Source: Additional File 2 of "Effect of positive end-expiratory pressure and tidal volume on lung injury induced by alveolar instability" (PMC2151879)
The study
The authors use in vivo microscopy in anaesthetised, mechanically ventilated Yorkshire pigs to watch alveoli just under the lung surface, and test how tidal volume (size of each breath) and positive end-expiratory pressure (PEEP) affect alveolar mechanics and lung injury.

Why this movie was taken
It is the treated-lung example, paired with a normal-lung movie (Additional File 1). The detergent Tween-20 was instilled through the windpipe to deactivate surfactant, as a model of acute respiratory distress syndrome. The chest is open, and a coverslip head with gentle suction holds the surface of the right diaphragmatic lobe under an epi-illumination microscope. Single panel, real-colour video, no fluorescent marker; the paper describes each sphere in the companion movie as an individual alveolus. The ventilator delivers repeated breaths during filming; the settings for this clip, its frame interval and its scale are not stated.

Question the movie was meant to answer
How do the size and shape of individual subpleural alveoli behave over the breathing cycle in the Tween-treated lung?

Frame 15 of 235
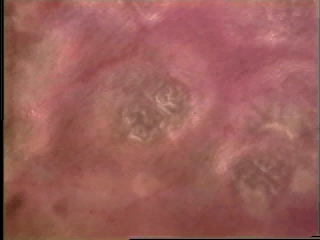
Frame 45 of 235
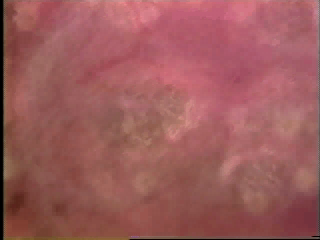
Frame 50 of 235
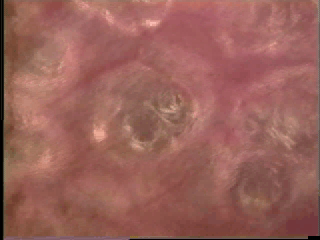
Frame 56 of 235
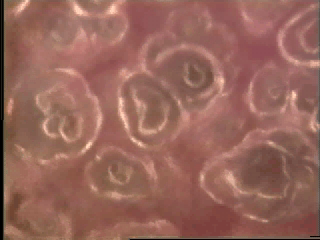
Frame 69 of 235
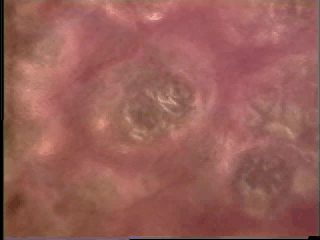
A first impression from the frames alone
Surviving alveoli crumple into crisp creases, which fits poorly with uniformly high surface tension. Seen: as the survivors lose gas (frames 14-15, 67-69, 124, 180, 232) their walls break into sharp folds, star-like in the lower-right alveolus, rather than shrinking as smooth, round bubbles. Established: high surface tension tends to minimise gas-liquid area, pulling lined walls smooth or filling folds with liquid, whereas a low-tension surface permits folding. Inference: the notes attribute the whole field to high tension, but the survivors may be sites where enough surfactant remains to let walls buckle around gas, so surfactant loss would be patchy between adjacent alveoli. Alternatives are creases in the pleura or tissue beneath a smooth liquid layer, or broken reflections.

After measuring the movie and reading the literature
Shrinking air sacs crease similarly each breath
In one movie of a detergent-injured pig lung, three air sacs that stay visible as the lung empties break into sharp lines that come back in the same places at every breath, but this does not show that those sacs kept their surfactant.

No test in this movie reads surface tension or depth, so the proposed cause, patchy surviving surfactant, cannot be tested directly; the one indirect test available came out against it.

When this detergent-treated lung empties, most air sacs fade into blurred pink tissue, but a central pair and one at lower right stay recognisable. In 3 of 3 of these, in 4 of 4 complete deflations, the smooth bright inner ring gives way within a few frames to short sharp lines. The first reader's observation is correct. In later deflations 45-88% of line pixels fall on lines again, against 9-13% by chance (18 of 18 comparisons), and whole patterns match at r = 0.82-0.90, against at most 0.43 elsewhere. That excludes noise and camera dirt.

The repeat is not special to creases. Two hazy regions and a closing alveolus also match themselves from breath to breath (r 0.60-0.85). The whole field returns to nearly the same state; what sets the survivors apart is stronger lines (ridge 0.007-0.014 against 0.003-0.0055). Contrast fades towards end-expiration, when the field is defocused.

The inference that creasing marks low tension fails on three points. Both clearly imaged alveoli that close also have their rings turn ragged before fading (2 of 2). Fixed-lung reviews report that surface tension itself imposes pleats and that high tension gives more (PMC10070844); mice with and without surfactant protein B both pleat at low pressure (PMC6747270). And normal alveoli carry fine lines throughout the breath, with no deflation-linked change in 4 of 4 measured, so lines do not report surfactant either way.

The most likely account is that slack walls fold in much the same way at each deflation and reflect the lamp from several facets. Folding is inference. Broken reflections from a tilted or liquid surface could explain much of what is seen, and a two-dimensional movie cannot decide whether septum, pleura or liquid is creased.

The source paper measures areas and counts and says this movie shows a continuum from slightly unstable alveoli to full opening and closing. In the text read and in all four figures I found no creases described or plotted. The nearest paper, PMC10070844, describes folding in fixed tissue and says it cannot yet be watched live; paper-bag folding is an old proposal (PMC6267411; PMC2206429). What is left as new is small: in three alveoli of one animal, a live pattern consistent with folding repeats from breath to breath. Depth imaging through deflation, with tension measured in survivors and closers, would settle it.

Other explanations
1. Optics, about 25%: broken ring-light reflections from a tilted, deeper or liquid surface as the field loses focus. For: bright rings at inflation look specular; contrast falls field-wide; every region repeats. Against: lines are crisp and strongest in survivors while the surroundings blur. Reflections contribute in any case; a 2-D movie cannot separate them from folds.

2. Creases only in pleura or tissue below a smooth liquid surface, about 10%. For: parallel LR lines at frames 16, 72, 126. Against: none seen in the pleura between alveoli, though haze could hide them.

3. Patchy residual surfactant letting survivors buckle, about 5%. For: different behaviour of neighbours. Against: closers fragment too; high tension also pleats. Size, tethering, liquid load or airway closure could equally decide survival.

4. Compression noise or fixed camera pattern: rejected.

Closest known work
Nearest: PMC10070844 (opened), review: septa crumpled at low pressure, pleats increased by high surface tension, and real-time visualization said not to be possible currently. Same: folding on deflation. Different: fixed tissue and electron microscopy, at a finer scale than these lines. Left as new: only that line patterns in 3 live surfactant-depleted alveoli repeat breath after breath.

PMC6267411 (opened): review citing Gil et al. 1979 for paper-bag folding and frequent pleats at low volume; fixed lungs.

PMC6747270 (opened): SP-B-deficient mice, pleats at 2 cmH2O in all groups, persisting at 10 cmH2O on day 3; fixed lungs.

PMC2206429 (opened): same laboratory; cites paper-bag folding as a possible mechanism in normal rat lung; creases not tracked in the passages read.

PMC7332732 (opened): injury heterogeneous at alveolar scale; no creases in the passages read.

PMC7105828 (opened): alveolar micromechanics review; no creases in the passages read.

PMC7338482 (not opened, abstract only): three alveolar phenotypes in VILI, resembling survivors and closers.

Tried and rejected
Noise, dirt and fixed camera pattern: rejected. Repeat in place as evidence for special anatomical crease lines: rejected, because hazy regions and a closer also repeat. A clean survivor/closer split in ring break-up: not found. Fixed-threshold line counts were weak for LR. Orientation coherence was low and variable (0.10-0.40), so no preferred direction is claimed. One-template breath tracking in the normal movie failed at many frames, so that comparison is approximate. Path dependence is not claimed as a mechanism because the two limbs were not matched for volume or focus.

